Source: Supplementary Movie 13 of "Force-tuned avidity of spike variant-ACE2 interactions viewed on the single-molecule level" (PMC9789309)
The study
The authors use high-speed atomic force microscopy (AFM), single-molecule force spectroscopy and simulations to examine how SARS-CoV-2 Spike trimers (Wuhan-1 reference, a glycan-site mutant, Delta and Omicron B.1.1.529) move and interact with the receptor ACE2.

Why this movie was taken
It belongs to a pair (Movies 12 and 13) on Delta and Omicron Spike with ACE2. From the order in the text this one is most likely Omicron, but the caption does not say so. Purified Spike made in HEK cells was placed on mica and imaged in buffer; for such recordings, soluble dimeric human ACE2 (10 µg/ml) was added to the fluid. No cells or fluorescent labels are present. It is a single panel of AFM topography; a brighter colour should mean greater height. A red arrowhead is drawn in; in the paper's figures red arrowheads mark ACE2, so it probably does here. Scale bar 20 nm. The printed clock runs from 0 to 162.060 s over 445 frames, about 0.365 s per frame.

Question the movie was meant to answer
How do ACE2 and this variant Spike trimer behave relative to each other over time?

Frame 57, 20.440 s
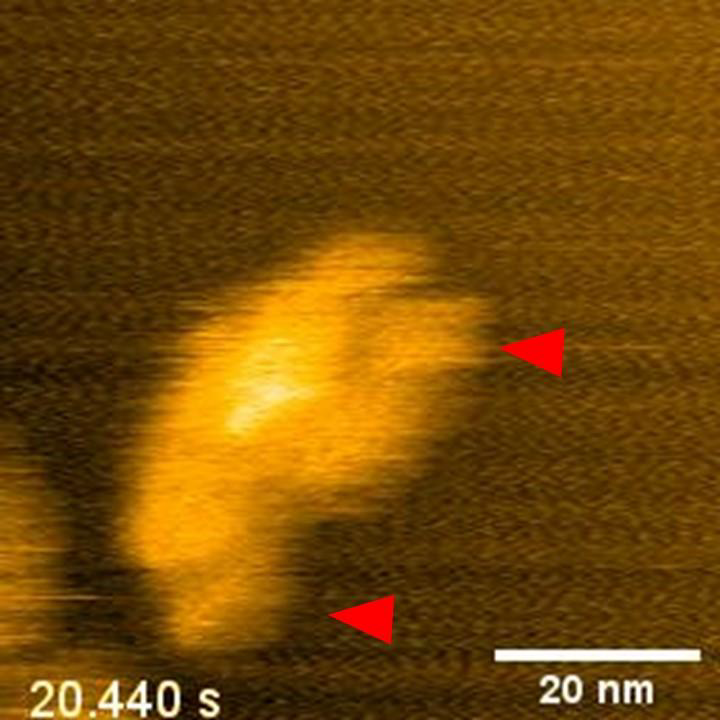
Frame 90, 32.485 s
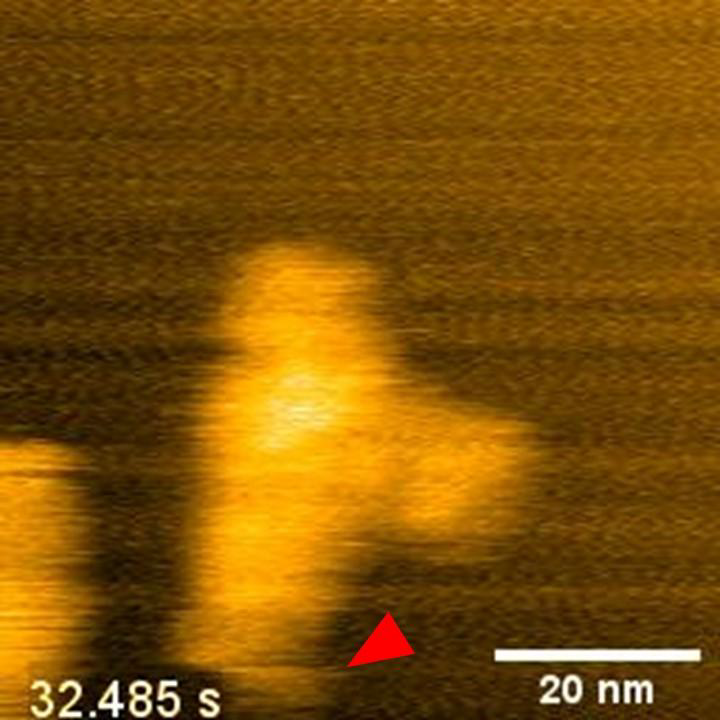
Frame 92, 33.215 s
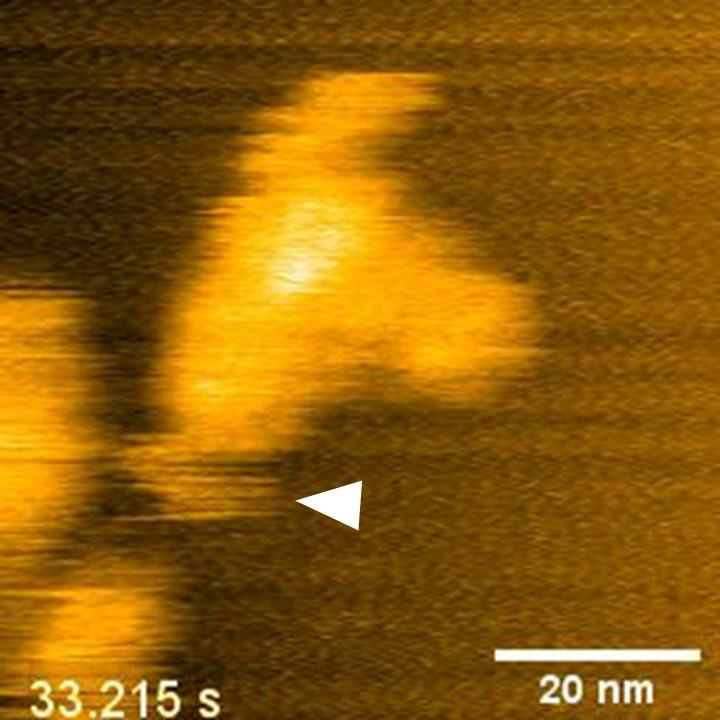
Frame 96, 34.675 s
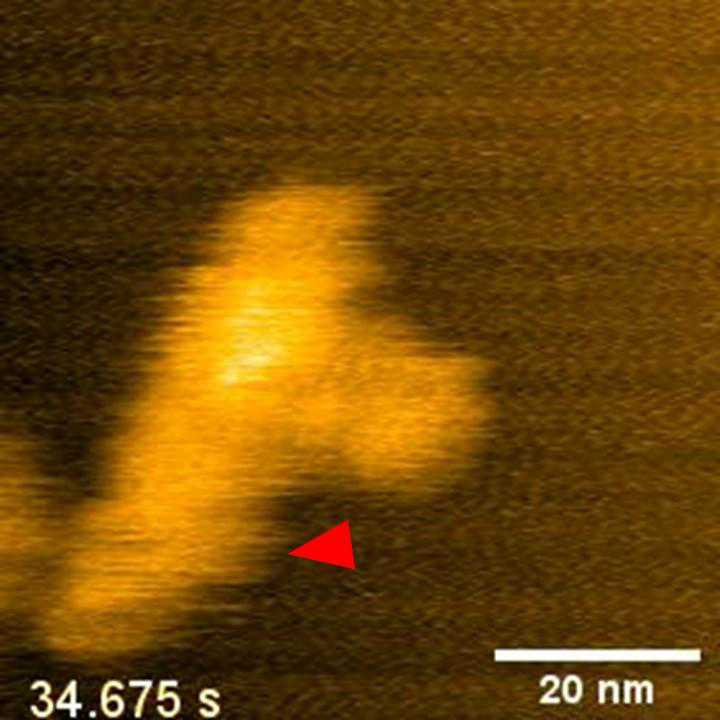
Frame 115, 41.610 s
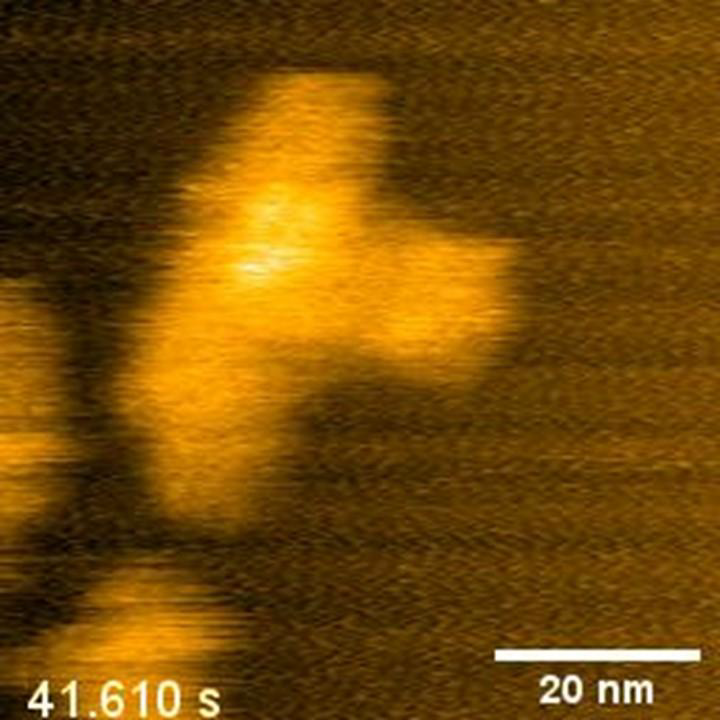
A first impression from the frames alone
Losses come in bursts, with a long spell of pivoting without marked loss between them. Frames and notes: marked losses on the lower arm cluster at about 4-33, 57-101, 120-134 and 146-160 s. Between about 101.5 and 119.4 s the end-piece keeps swinging but no loss is marked on that arm. Partners usually return in the next scan. Established, as cited in the notes: pulling experiments give Omicron unbinding rates far slower than one event every few seconds. Inference: a single first-order unbinding step would not naturally give such bursts. The complex may switch slowly between a well-seated contact that only pivots and a loosened contact that flickers while ACE2 stays trapped nearby. Changing tip force or a changing local crowd could also produce the bursts.

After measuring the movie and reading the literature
Receptor-loss bursts rest mainly on uneven hand marking
In one AFM film of a coronavirus Spike with its receptor, the hand-drawn loss marks are somewhat unevenly spaced, but 14 of 50 frames in the spell said to be free of loss fray as much as a typical frame marked as a loss, so slow switching between two bound states is not supported.

Not tested first: imaging force, a second scorer, a one-state comparison for the hidden Markov model, and fraying in control movies. The cause of any uneven timing is therefore inference.

The first reader saw losses bunch on the lower arm of a Spike trimer, with a spell at 101.5-119.4 s in which the end-piece only pivots, and proposed slow switching between a seated and a loosened receptor contact.

The marks are as described: 41 white marks on that arm, with gaps at frames 278-329 and, longer, 92-157. Spacing is mildly uneven (p = 0.015), but merging quick repeats gives p of 0.04-0.09, cutting out frames 93-156 gives 0.06-0.08, and counts per window are not over-dispersed. Pooling all arms gives stronger clustering (p = 0.0004).

The named spell is not calm in the pixels. A fraying score that ignores arrow colours tells white from unmarked frames (AUC 0.76) but hardly white from red (0.62), and depends on threshold. In 279-328, 14 of 50 frames reach the white-mark median, against 24% overall. Frames 285, 288 and 307 look like white-marked ones but carry red.

Frames 117-156 are truly calm: 0 of 40 above 0.3. They follow a blob touching and parting from the arm, during re-framing, and no receptor is marked there between 120 and 151. An arm with no marked partner cannot show marked loss. Whether it is empty or firmly occupied is unknown.

Against my reading: the view also jumps near marked bursts; fraying lasts 2-3 s beyond chance; and marks agree with the model in frames 368-399 (0% frayed) and 400-445 (91%). Against two modes: the named pivoting spell is 66% frayed, frames 1-60 hold 5 losses at 8% frayed, and only 61% of white frames fall in the frayed state. Fraying showed no link to the top arm or background but a weak one to the right arm (0.17), using the uncorrected score.

HS-AFM scanning can break even biotin-streptavidin at similar amplitude, so the contrast with slow pulling off-rates does not require a new bound state. Movie 12 (14 marks) shows no significant bursts, with low power. The paper shows loss and return in Supplementary Fig. 15 without timing. I found no report of bursts. One particle with hand-drawn marks does not support the two-mode idea; raw heights, logged force and many trimers would be needed.

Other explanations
1. Chance gaps of a memoryless loss (about 20%). For: p 0.04-0.09 after merging repeats, 0.06-0.36 within the two stretches. Against: p = 0.015 over the whole record; fraying is autocorrelated.
2. Tip-driven displacement varying with force or scan position (about 15% as main cause). For: corrected fraying rises with image position (rho 0.15 with core y; 0.34 with tip y is partly built in); scanning breaks even biotin-streptavidin at 3.3 nm amplitude (PMC7496922), and this paper used about 3 nm at 85-90%. Against: no correlation with top-arm fraying (0.04), background streaks (0.05) or background noise (0.03); the white-mark rate does not follow core y steadily (0.33 per s in the highest-placed frames, 0.13 next, then 0.13, 0.33, 0.37, 0.26). Force and scan settings cannot be tested here.
3. Slow two-mode contact (about 7%). For: HMM dwells of 5-6 s, agreement in 368-399 and 400-445, persistence. Against: the named pivoting spell is 66% frayed-state; frames 1-60 hold 5 white marks with 8% frayed-state, 61-92 hold 5 with 22%; only 61% of white frames are in the frayed state; no partner is marked through most of the calm spell.
4. Other (about 3%). Local crowd is included in the best explanation: blob docking for; no correlation with neighbour fraying against (rho 0.00); neighbour distance not measured.
CAUTION: the correlations in a check used the first fraying score, which could touch the printed clock, and were not rerun on the corrected score. There, lower-arm fraying also rose weakly with right-arm fraying (rho 0.17, p = 0.0005; slow part 0.37, p = 0.05), so it is not shown to be confined to the lower arm.

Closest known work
Nearest opened: PMC9789309 (source): same loss and return of ACE2 on each arm; no intervals or bursts. PMC7496922 (opened in part): HS-AFM scanning breaks strong protein-ligand bonds depending on line rate and set point; different molecules, precedent for tip-caused loss. PMC13528683 (opened in part): HS-AFM and pulling on Spike variants, slow Omicron off-rates; no burst timing in the passages read. PMC8963877 (abstract only): smFRET of Spike conformations with ACE2. Left as new: only uneven mark spacing on one particle, which I do not regard as a biological result. Five searches found no report of bursts; this is not proof of absence.

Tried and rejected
A burst test on all arms pooled gave p = 0.0004; it is strongest for bursts but mixes arms that are often marked together. White marks on the other two arms (19) gave p = 0.015 for CV, 0.027 for longest gap and 0.12 for dispersion. Red marks are also clustered, which fits uneven marking but also uneven occupancy. The first fraying score could reach the printed clock; its peak at frames 61-92 fell from 0.391 to 0.191. A classifier trained on white marks was dropped as not blind. Simple orange thresholds failed and were replaced. No identical consecutive frames were found. Not run: one-state HMM comparison, correlations with the corrected score, fraying in control movies; the call limit was reached.

